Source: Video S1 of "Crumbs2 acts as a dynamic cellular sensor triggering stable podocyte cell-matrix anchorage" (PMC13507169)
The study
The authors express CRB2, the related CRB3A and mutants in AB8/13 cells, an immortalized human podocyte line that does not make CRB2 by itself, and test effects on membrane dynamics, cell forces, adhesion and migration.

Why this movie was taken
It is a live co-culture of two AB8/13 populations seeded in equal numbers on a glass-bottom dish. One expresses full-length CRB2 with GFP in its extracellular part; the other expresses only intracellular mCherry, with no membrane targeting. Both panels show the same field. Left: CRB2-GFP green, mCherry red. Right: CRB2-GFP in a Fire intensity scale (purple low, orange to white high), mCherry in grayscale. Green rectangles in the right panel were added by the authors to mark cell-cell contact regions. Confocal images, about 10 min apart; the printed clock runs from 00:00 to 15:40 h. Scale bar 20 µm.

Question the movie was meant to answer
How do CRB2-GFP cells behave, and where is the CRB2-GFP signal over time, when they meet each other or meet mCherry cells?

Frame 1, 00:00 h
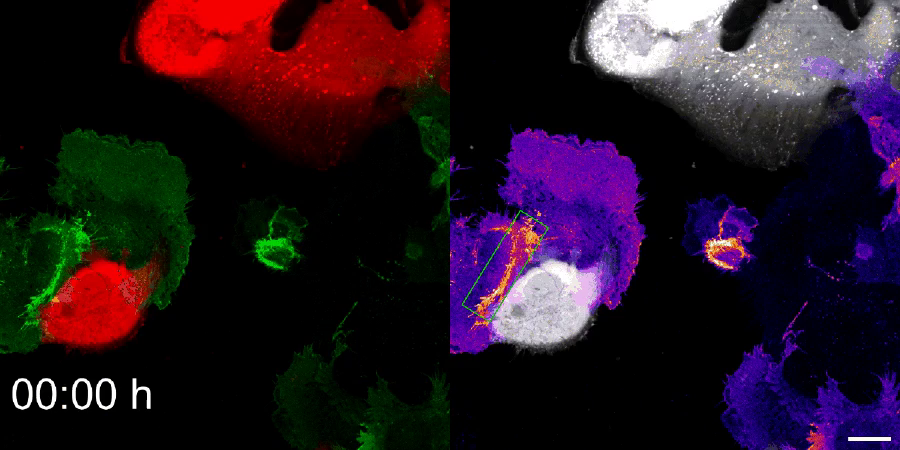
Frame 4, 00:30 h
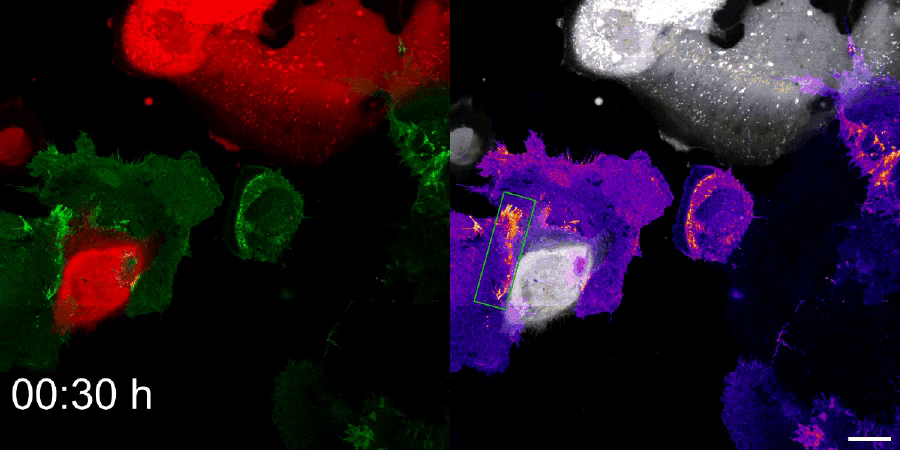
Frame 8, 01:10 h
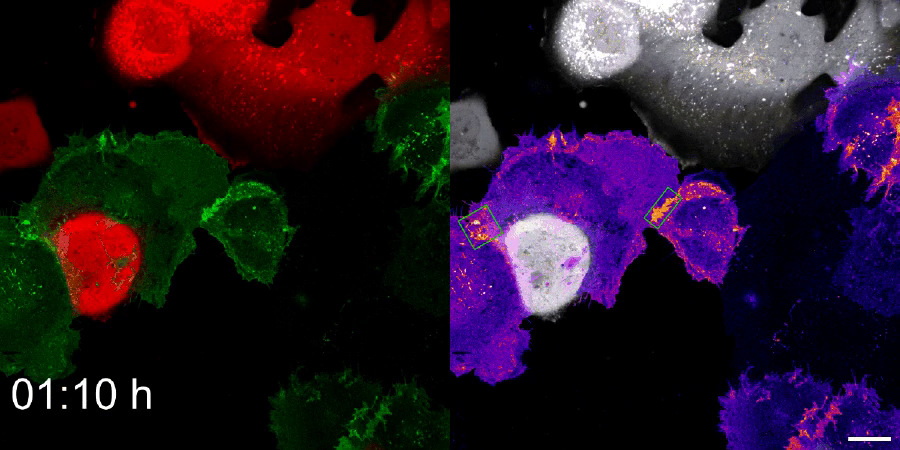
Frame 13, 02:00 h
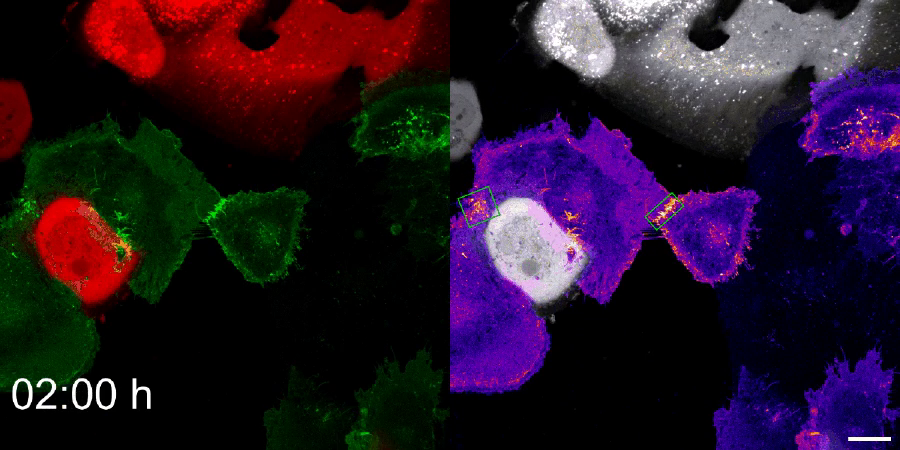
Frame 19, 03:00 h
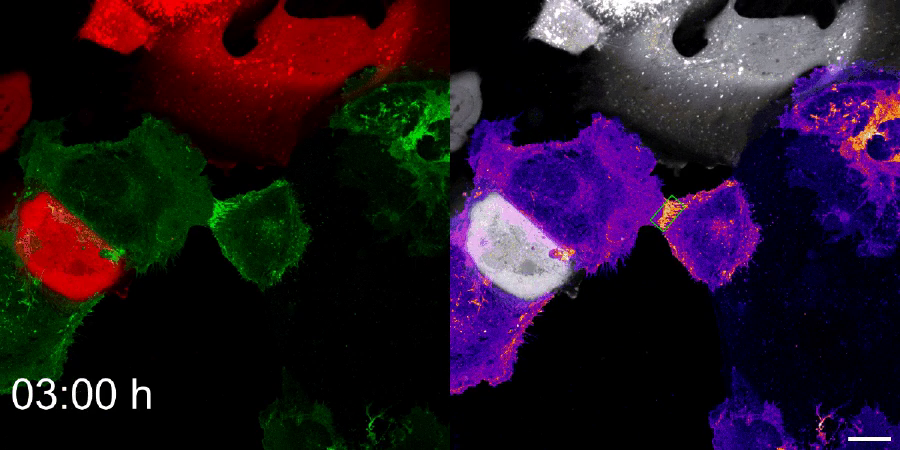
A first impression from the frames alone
The 'rebuilt' older contact forms on the opposite flank of the mCherry cell, as if the mCherry cell were squeezed out from between two CRB2 cells. Seen: at 00:00-02:00 the marked contact lies beside and then above the compact mCherry cell. It fades by 02:10. The contact marked from 04:00 starts at the opposite, lower corner of that cell, then lengthens below it by 05:20-06:30 while the mCherry cell ends up above the joined CRB2 cells. This corrects my notes, which called it the same contact rebuilding. Inference: it is a new border made by a neighbour exchange. CRB2-CRB2 adhesion may zip shut behind a non-expressing cell and exclude it, a small-scale version of differential-adhesion sorting. Random motility of three cells could give the same result.

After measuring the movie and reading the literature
A cell passes between two CRB2 cells
In one event, a cell lacking CRB2 moved about 60 µm up between two CRB2 cells; their first contact faded on its upper-left side and a second one formed below it, too late to have started the movement, so the 'rebuilt' contact is really a new one.

First, what is missing: this is one event in one movie. There is no control crossing, no uncropped field, no z-stack and no force data, and the files cannot supply them.

The first reader's correction stands. Two CRB2 cells at the left begin with a bright shared border beside a compact mCherry cell that sits in a notch below it. Over two hours the mCherry cell advances upward and left; the border shrinks to a small patch above it and is no longer enriched at 02:10 h. Until about 03:40 the mCherry body lies between the two CRB2 cells. Their free lower edges touch below it at 03:50-04:00 h, loosen, and from about 05:00 h grow a long CRB2-rich border. CRB2-GFP sampled around the mCherry cell shows an early upper-left band and a late lower band with no bright sweep between them. The ring also picks up edges and overlaps, with isolated high values before contact below and after loss above, so the images carry the argument as much as the numbers. Thin GFP beside the cell and the crop edge leave room for a hidden link.

The expulsion inference is weaker. The mCherry cell travels about 64 µm by 06:30 h, and 43 µm of that precedes the lower contact. Net speed is 13 and 10 µm/h before contact, 11 and 8 after. A zipper closing below it cannot have begun the movement. It could still have helped late, or kept the cell out.

Whether the mCherry cell opened the first border is unknown. The other marked CRB2 contact in the field, between the large and the small right-hand cell, also opened at about 03:30-04:20 h and re-formed with no cell passing between. So both marked contacts opened, and only one was crossed. CRB3A contacts also come and go without an intruder. Spontaneous opening followed by drift is a serious rival.

None of the four other data movies offered the layout needed for a repeat in the frames sampled. The paper's Fig. 7A prints the before, during and after panels, while its text calls CRB2 contacts very stable throughout. Its force data say that CRB2 does not strengthen cell-cell binding, which fits contacts that open and re-form.

Junction loss followed by a new junction is well known, and co-culture sorting has drivers other than adhesion. The value here is mainly a correction: time series from this movie must not treat the early and later boxes as one junction. The next step is to count crossings and re-formed contacts over many fields against CRB3ΔICD.

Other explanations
1. The first contact dissolves by itself and the mCherry cell drifts into the slack: about 30%. For: the second contact opens and re-forms without an intruder; contacts also come and go in CRB3A cells without one. Against: in this pair the loss follows the advancing body; at 10 min intervals cause and order are unresolved.
2. CRB2-CRB2 zipper drives the mCherry cell out (first reader's inference): about 8% as main driver. For: the lower border lengthens while the cell moves its last ~20 µm. Against: about two thirds of the movement came first, no speed-up, and the authors' force data say CRB2 does not strengthen cell-cell binding. Not excluded: the new border keeping the cell out afterwards.
3. One continuous border slides around or over the mCherry cell out of plane or off-field: about 12%. For: thin GFP along its left side to about frames 20-22, GFP over the cell, cropped left edge. Against: no bright band sweeps between the two positions, and the lower edges are visibly free until 03:50.
4. Artefact (drift, splice, scaling): under 1% (Fig. 7A shows the same layout).

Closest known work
Nearest: PMC13507169 (source, opened) prints the same event in Fig. 7A without describing it.
PMC8887740 (opened, passages): model and fly data on junction loss followed by growth of a new junction. Same logic; differs in being a four-cell T1 in a confluent epithelium, here a third cell crosses a sparse pair.
PMC8180261 (opened, passages): ~10 h cone-cell intercalation with preferential Nephrin-family adhesion. Similar time scale; programmed tissue context.
PMC6589087 (opened, passages): co-culture sorting by heterotypic repulsion. Same kind of assay; repulsion was not measured here.
PMC9780758 (search result, not opened): live imaging of CRB2 variants.
Left as new: only the reading that the early and later boxes in Video S1 are two different borders, with a CRB2-negative cell passing between, n = 1.

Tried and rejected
Automatic detection of author boxes failed on many frames; positions read by eye. Threshold separation of the two GFP cells was not scored: lamellae overlap the mCherry cell and the left edge is cropped. mCherry fringe as proof of a leading edge: confounded by nearby mCherry cells. Speed change as proof of self-propulsion: it argues against a push by the new contact but cannot tell crawling from being carried. The large CRB2 cell was not tracked. Upper-left ring values after about frame 30 are not a junction measure, since that sector is then other mCherry cells, empty ground or crop edge.

